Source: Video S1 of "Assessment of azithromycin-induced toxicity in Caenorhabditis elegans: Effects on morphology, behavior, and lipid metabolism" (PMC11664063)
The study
The authors raise wild-type (N2) Caenorhabditis elegans from embryo to the L4 stage, for 48 hours, on plates whose bacterial food contains the antibiotic azithromycin, and measure body size, movement, feeding, fat, reproduction and response to an odorant.

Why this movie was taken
It belongs to the thrashing assay. L4 worms were washed in M-9 buffer, put on plates without food, given a short time to acclimatize, and filmed for 30 s per group through a stereo zoom microscope; thrashes were counted over 10 s. Four panels, left to right: OP50 (bacterial food only), DMSO (solvent control), 0.0038 and 0.00038 (azithromycin, mg/ml). The slide gives 2x magnification and 15 worms per group; the methods say at least 20. The worms are the dark, thin, curved shapes; there is no fluorescent marker. No clock or scale bar is visible in the frames seen, and whether playback is real time is not stated.

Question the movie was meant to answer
Does raising worms on azithromycin affect their thrashing compared with the two controls, and does this depend on the dose?

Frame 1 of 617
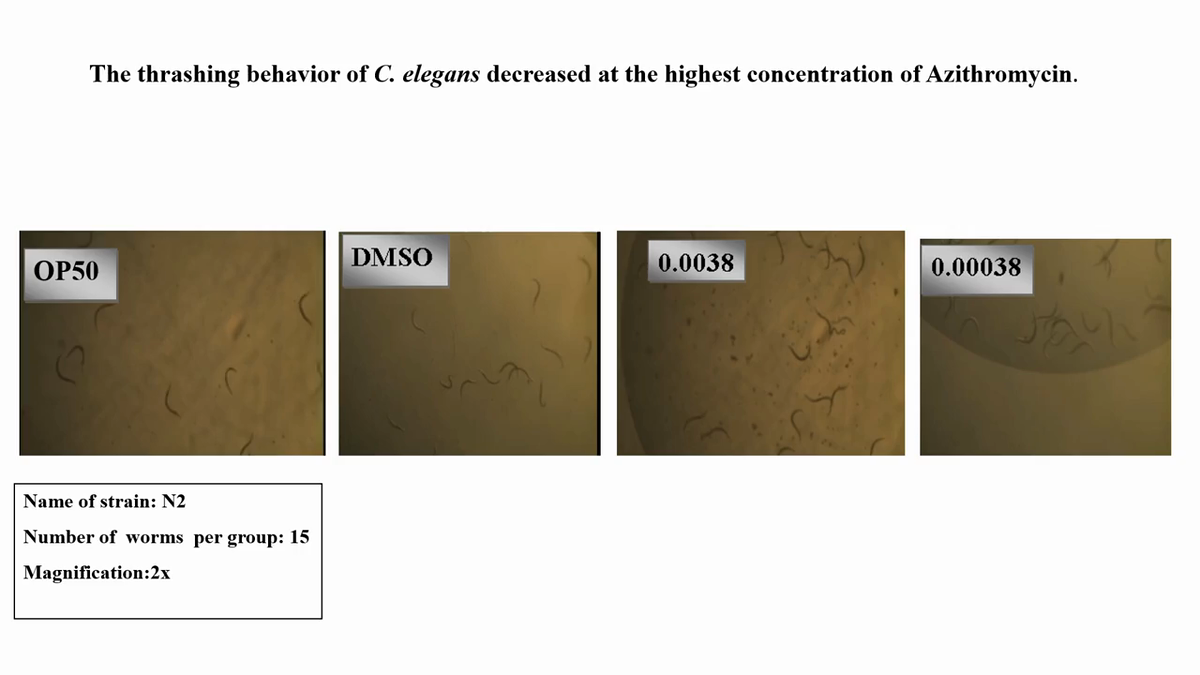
Each worm here is a swimming machine built from four strips of body-wall muscle, 95 cells in all, driven by nerve cord motor neurons. Cholinergic neurons contract one side while GABAergic neurons relax the other, and stretch feedback helps carry the bend along the body. In other work, healthy worms in liquid alternate C-shaped bends to either side at roughly one to two cycles per second, a rhythm that demands well-timed synapses, sound muscle and steady ATP.

The experiment asks whether growing up on azithromycin weakens that output. The drug blocks bacterial ribosomes, so it could plausibly impair the related mitochondrial ribosomes, or act indirectly by altering the bacterial food or slowing development; thrashing alone cannot separate these.

In this first frame, worms in all four groups hold bent postures, many of them C-shaped and some closer to an S, including those at 0.0038 mg/ml, so body-wall muscle can still hold a curve at the higher dose. Several treated worms touch or overlap, and the 0.00038 animals crowd near the drop's edge, where contact and shallow fluid could hinder strokes. A single posture gives no rate, so the decrease stated in the slide title remains untested here.

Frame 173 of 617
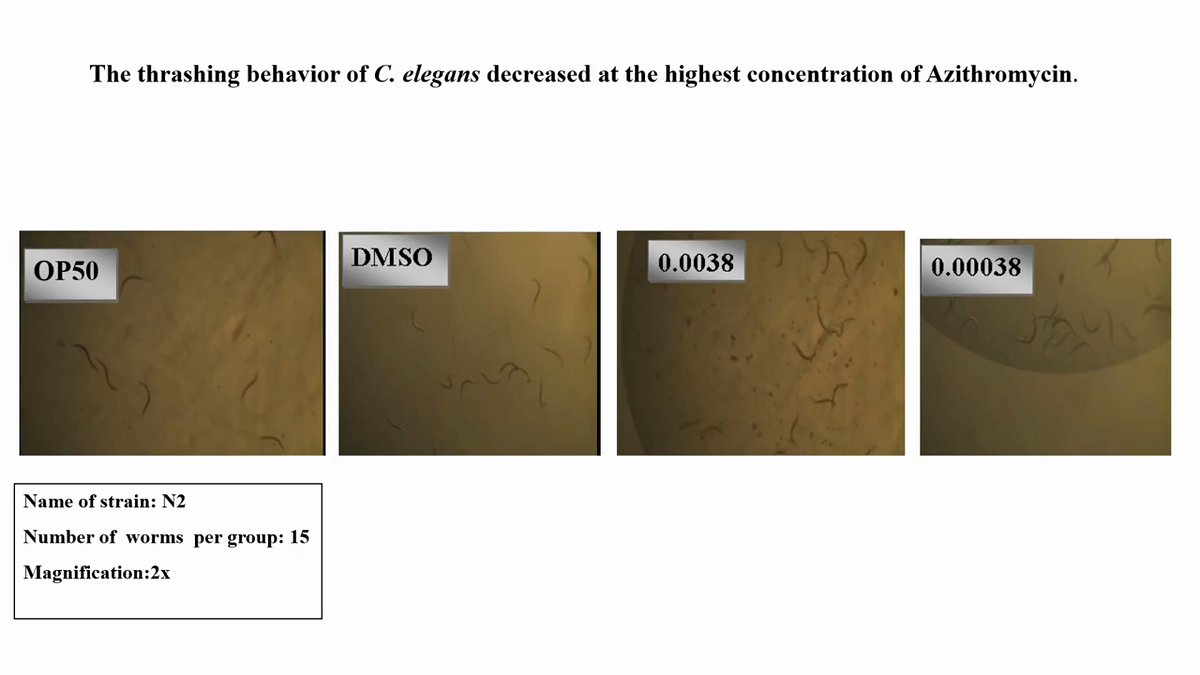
The untreated OP50 worms are swimming in a steady rhythm: their motor circuit is switching contraction between the dorsal and ventral muscle strips. Two near the middle of the group bow one way, then the other, again and again, and the group repeats its postures about every 15 frames, with single worms ranging from roughly 12 to 18. That gives each about ten full cycles before the whole group stops moving together near frame 157, and sets the control rhythm, in frames because playback speed is unknown. Their bodies also turn and drift, and one swims out toward the edge of the field, so the strokes probably produce some thrust.

At 0.0038 mg/ml, worms start reshaping their bodies only near frame 161, just after the OP50 group stops. One in the middle already passes from a U to the opposite arch and back, so their nerve-muscle system is not paralysed. They stay near their starting places, but less than one control cycle has played, so this says nothing about weak propulsion.

The DMSO and 0.00038 worms keep identical postures throughout. Every animal in a group, even in the controls, starts or stops together, so the clips probably play in turn and stillness is not evidence of paralysis.

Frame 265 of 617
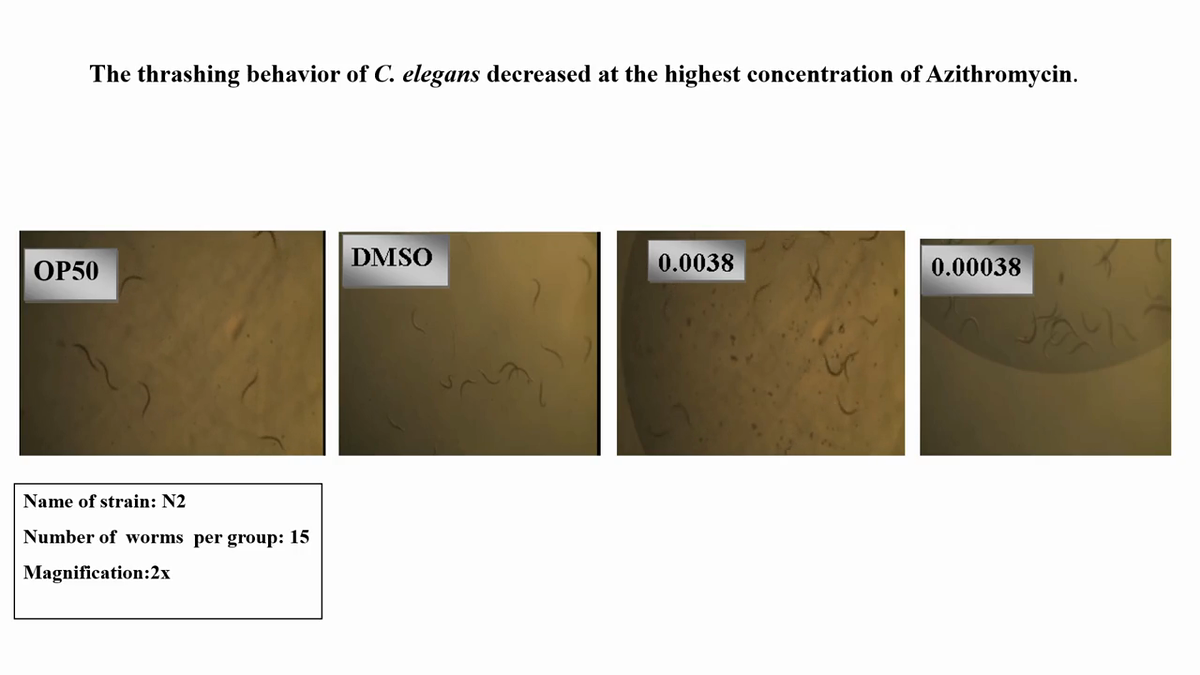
At 0.0038 mg/ml, the worms' motor circuits are driving full, regular alternation of the body-wall muscle, so 48 hours at the highest dose shown has not abolished swimming. One worm in the middle bends into a deep U, flips to the opposite arch and returns to the U about every 15 frames, making about six cycles in this interval. This is close to the rhythm the OP50 worms showed, and its bends are deep on both sides. One muscle strip must therefore relax in time for the other to shorten, with no sign of a held bend.

Worms low in the group pass through S-shaped and C-shaped postures, and two near the top come to cross in an X. The middle worm ends up about one body length from where it began, and others shift too, while particles around them hold position, so their own strokes, rather than bulk flow, probably move them.

Every OP50 worm now holds exactly the same posture, as do the DMSO and 0.00038 worms. Those clips are probably paused, so their stillness shows neither fatigue nor a drug effect. Over this stretch no marked slowing is evident at the higher dose, assuming both clips play at the same speed.

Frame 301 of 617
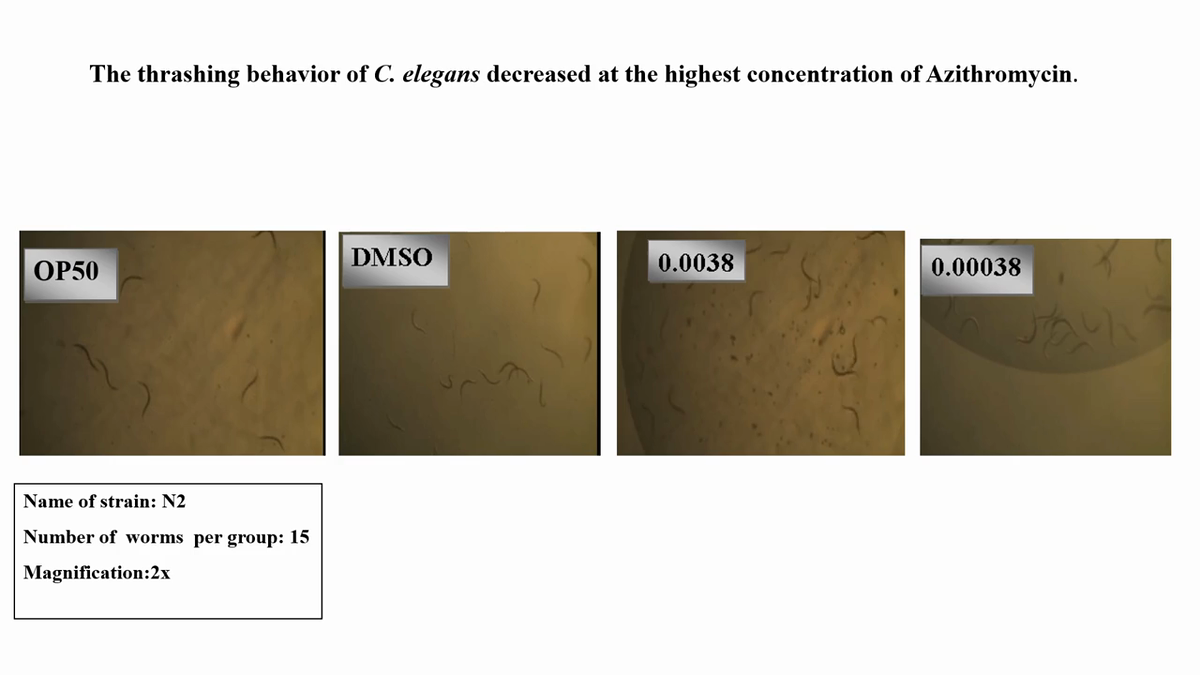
Worms raised at 0.0038 mg/ml keep switching contraction between their opposing muscle strips at an unhurried but regular pace. Two worms low in the group and one near the far side now bow opposite to their earlier curves. The deep U in the middle flips to an arch and back twice more, although a neighbour now overlaps it, so its return does not mean a bend that fails to relax.

Across their clip so far the group repeats its postures about every 16 frames, against about 15 for the OP50 worms, and single animals range from about 13 to 17, inside the untreated range. A difference this small between one clip of each group is not evidence of slowing. Reversal alone would be weak evidence that inhibition works: in other work, worms lacking GABA transmission still alternate when swimming, but more slowly and with smaller bends (PMC7986531). The near-control rhythm and deep bends here are better evidence that both excitation and inhibition are largely spared.

The X-shaped pair has shifted apart but still touches. The other three groups hold identical postures, consistent with paused clips.

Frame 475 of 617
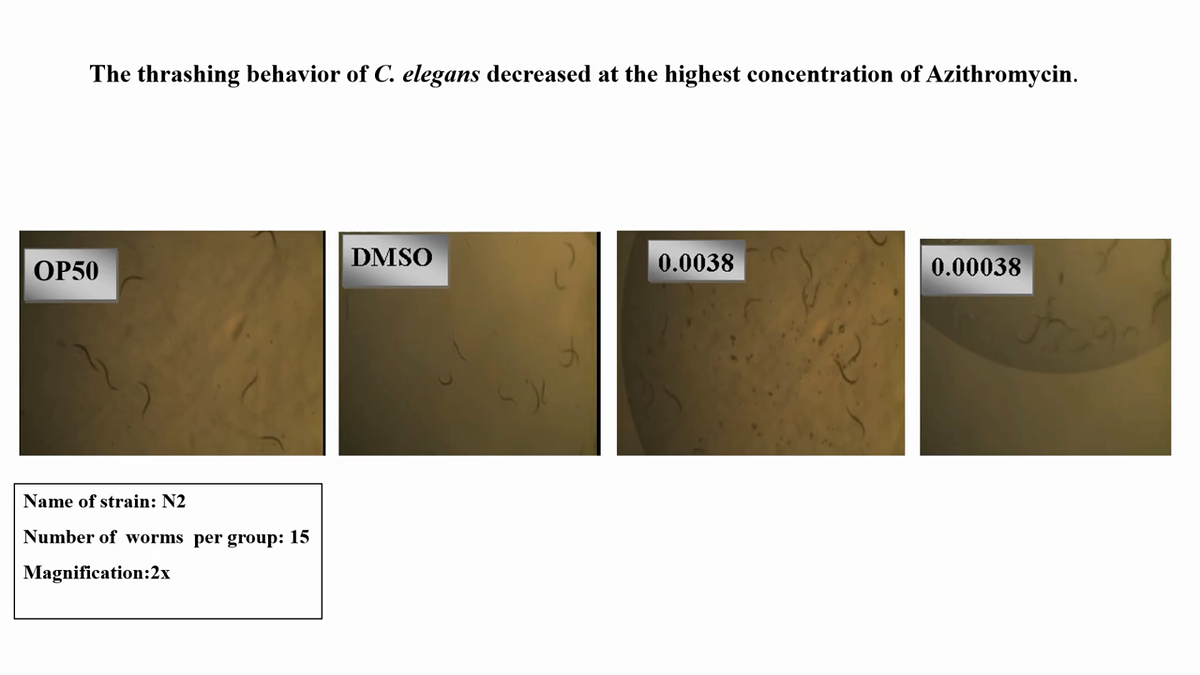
The solvent-raised worms are now swimming: from about frame 311 their motor circuits switch contraction between the dorsal and ventral muscle strips. One DMSO worm near the upper far edge bows one way, then the opposite way, and repeats, and the group returns to similar postures about every 15 frames. Solvent exposure has therefore not abolished or visibly slowed thrashing relative to OP50. A small hooked worm flexes but hardly travels, showing that bending need not produce much displacement.

One DMSO animal, straight with a hooked end, does not move at all while its neighbours swim past it. Its stillness is real, since its clip is playing. In other work, worms in liquid alternate swimming with quiet bouts (PMC2834598), and worms in the sleep-like state before a moult often hold a hockey-stick posture (PMC4099128); this worm could be quiescent, injured or dead. One such animal would lower a control count.

The 0.0038 worms change until about frame 313, then all freeze as the DMSO worms start, so that freeze is probably not drug-induced paralysis. Their 16-frame cycle is nearly the same as the DMSO cycle, so these clips give no clear sign of slowing. The 0.00038 worms start only near frame 465, where they are rearranged and newly curved near the drop's edge.

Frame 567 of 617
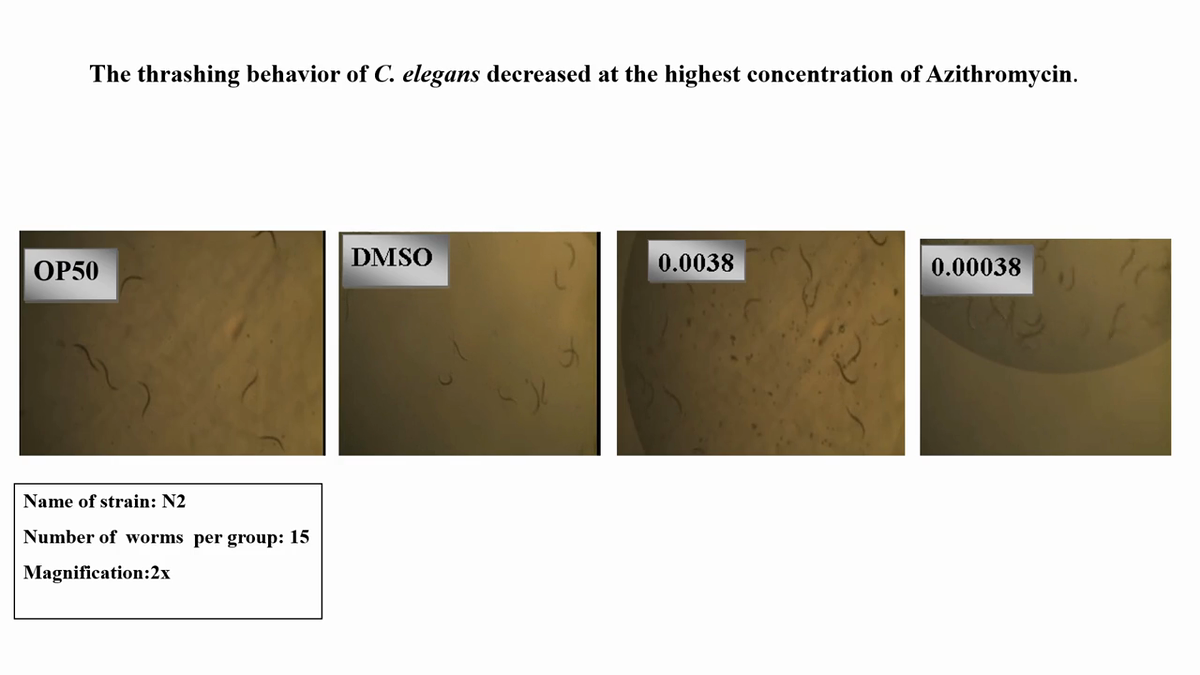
The worms raised at 0.00038 mg/ml are now clearly swimming, and their motor circuit is alternating faster than in any other group. They repeat their postures about every 12 frames, against 15 to 16 in the two controls and at 0.0038 mg/ml. A small worm that comes to lie beside the dark body higher in the drop changes repeatedly between an arch and a cup in about that time, so the opposing muscle strips are truly taking turns. The branched tangle near the drop's edge separates into short C- and S-shaped bodies, then the group is rearranged again. The dark body and the rim stay put, so the worms' own strokes probably move them rather than flow.

Crowding at the edge, raised earlier as a possible hindrance, evidently does not stop them, though contact or shallow fluid may still alter their strokes. Overlaps prevent most individuals being followed for long, but the group rhythm is clear.

The other three groups stay frozen, as expected of clips playing in turn. Worms at the higher dose thus beat more slowly than these, but not clearly more slowly than the controls. If the clips play at equal speed, the odd group here is the low dose, which could reflect stimulation by the drug, body size, crowding or temperature.

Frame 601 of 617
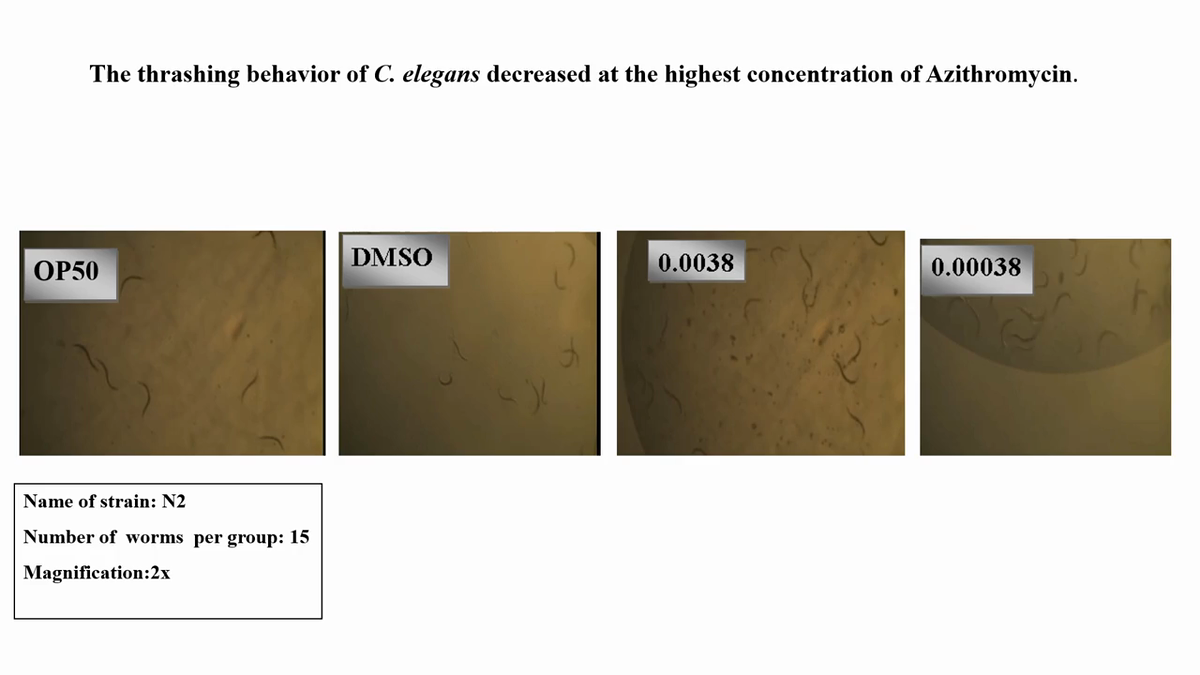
The worms raised at 0.00038 mg/ml are still swimming at the same quick pace, so their motor circuit keeps driving the body-wall muscle with no sign of tiring in this stretch. The small worm beside the dark body goes from an arch to a cup and back to an arch in about 10 to 12 frames, a full change of the contracting side. About three such cycles fit between these two views, so their different postures reflect the moment within a stroke as much as any lasting change.

Near the drop's edge, slender and V-like bodies give way to a broad C, an S and stacked curves. An arched worm now lies beside a stretch of rim that was empty, and the long, nearly straight worm on the far side is gone from its place. The small dark body and the rim have not moved, which again favours the worms' own strokes over flow. Deep curves in several animals suggest that muscle can still shorten strongly.

The other groups are unchanged, as expected of paused clips. Both doses leave bending and swimming intact. The higher dose runs slower than the lower, yet about level with OP50 and DMSO, so these clips do not by themselves show the decrease in the slide title; that rests on the authors' counts.

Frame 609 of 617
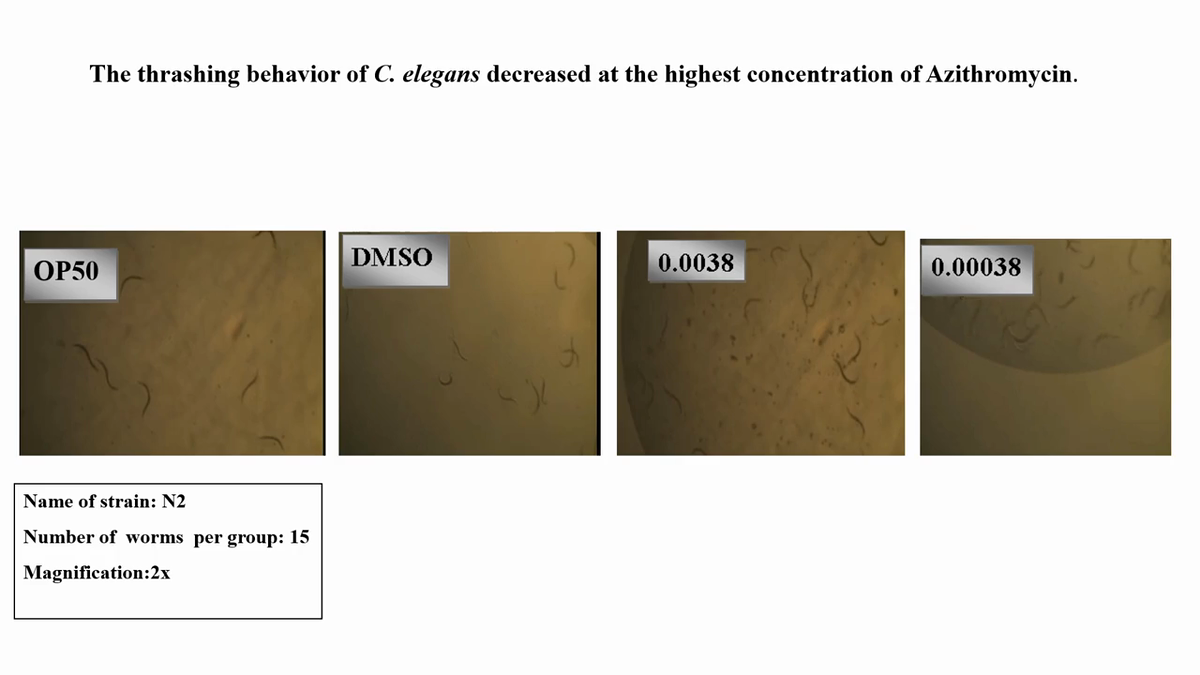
The worms raised at 0.00038 mg/ml are carried through about two-thirds of a swimming cycle in these eight frames, as their motor neurons shift contraction along and between the muscle strips. A hooked worm in mid-drop first closes into an arch, then unfolds into a shallow S. The arched worm near the rim straightens fully by about frame 605 and has begun to bend again, so its lopsided shape is a new stroke starting rather than the old one fading. A small C beside the label becomes nearly straight. Posture thus changes faster than position, as expected when each bend forms and relaxes within a stroke while the body travels little.

The stacked curves near the edge open into a broad arch by frames 605 to 607, then form a deep cup. This probably shows one worm reversing its bend within a few frames, though a neighbour overlaps it. Such speed requires quick relaxation of the side that was contracted.

The other groups hold still, again consistent with paused clips. The fast strokes here agree with the 12-frame rhythm seen since this clip began; without a known playback speed they cannot be turned into thrashes per second.

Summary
Swimming worms bend when cholinergic motor neurons contract muscle on one side while GABAergic neurons relax the other. The sides then exchange roles, with stretch feedback helping the bend travel along the body. The four clips play in turn, about 150 frames each: OP50 to about frame 157, 0.0038 mg/ml from about 161 to 313, DMSO from about 311 to 467, and 0.00038 mg/ml from about 465 to the end. Each group is motionless outside its own stretch, controls included, so that stillness is not paralysis. While playing, worms in every group bend to both sides in a regular rhythm. Postures repeat about every 15 frames in OP50 and DMSO, 16 at 0.0038 mg/ml, and 12 at 0.00038 mg/ml. A worm at 0.0038 mg/ml flips between a deep U and the opposite arch about every 15 frames while travelling about one body length. One DMSO animal stays completely still while its neighbours swim. Neither dose abolishes the motor rhythm.

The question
The movie answers the question in part. Worms raised at either dose still swim, with full reversals of the bend. If all clips play at the same speed, the higher dose beats about as fast as the two controls: its cycle is only about 5% longer, and single worms (about 13 to 17 frames) lie within the OP50 range (about 12 to 18). It is clearly slower only than the lower dose, whose cycle is about a fifth shorter than the controls'. These clips therefore do not by themselves show the decrease in the slide title relative to the controls, nor a simple dose-dependent slowing. They cannot refute it either: each group is one short clip with few followable worms, playback speed is unstated and could differ between clips, and crowding and position in the drop differ. The stated decrease rests on the authors' 10 s counts.

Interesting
1. The low-dose worms beat faster than both controls. Mild drug stimulation, smaller bodies, warmth, contact at the drop's edge or a different clip speed could explain this; in other work azithromycin at higher concentrations raised pharyngeal pumping and lowered ATP (PMC10683609), so its motor effects need not be purely depressive. Confidence in the frame-based difference is high, in a drug cause low. Blinded filming of isolated, stage-matched worms with a clock in view would test it.

2. One DMSO animal, straight with a hooked end, never moves. Quiescent worms before a moult often hold such a posture (PMC4099128), but it could be injured or dead. Confidence is low. A touch test and moult staging would decide, and matter because L4 worms entering the moult would lower thrash counts in any group.

3. Worms can bend without travelling far: a small hooked DMSO worm flexes nearly in place, and a worm at 0.0038 mg/ml makes five to six cycles while moving about one body length. Thrash count and propulsion may therefore be separate outputs. Confidence is moderate. Midline tracking could measure rate, amplitude, wave speed and displacement together.

4. DMSO worms look about a quarter shorter than OP50 worms, while those at 0.0038 mg/ml look about as long as OP50. Solvent-slowed growth would be expected in the drug groups too if they received the same solvent, so unequal panel scaling is at least as likely; confidence is low. Calibrated lengths and vulval staging would separate these.

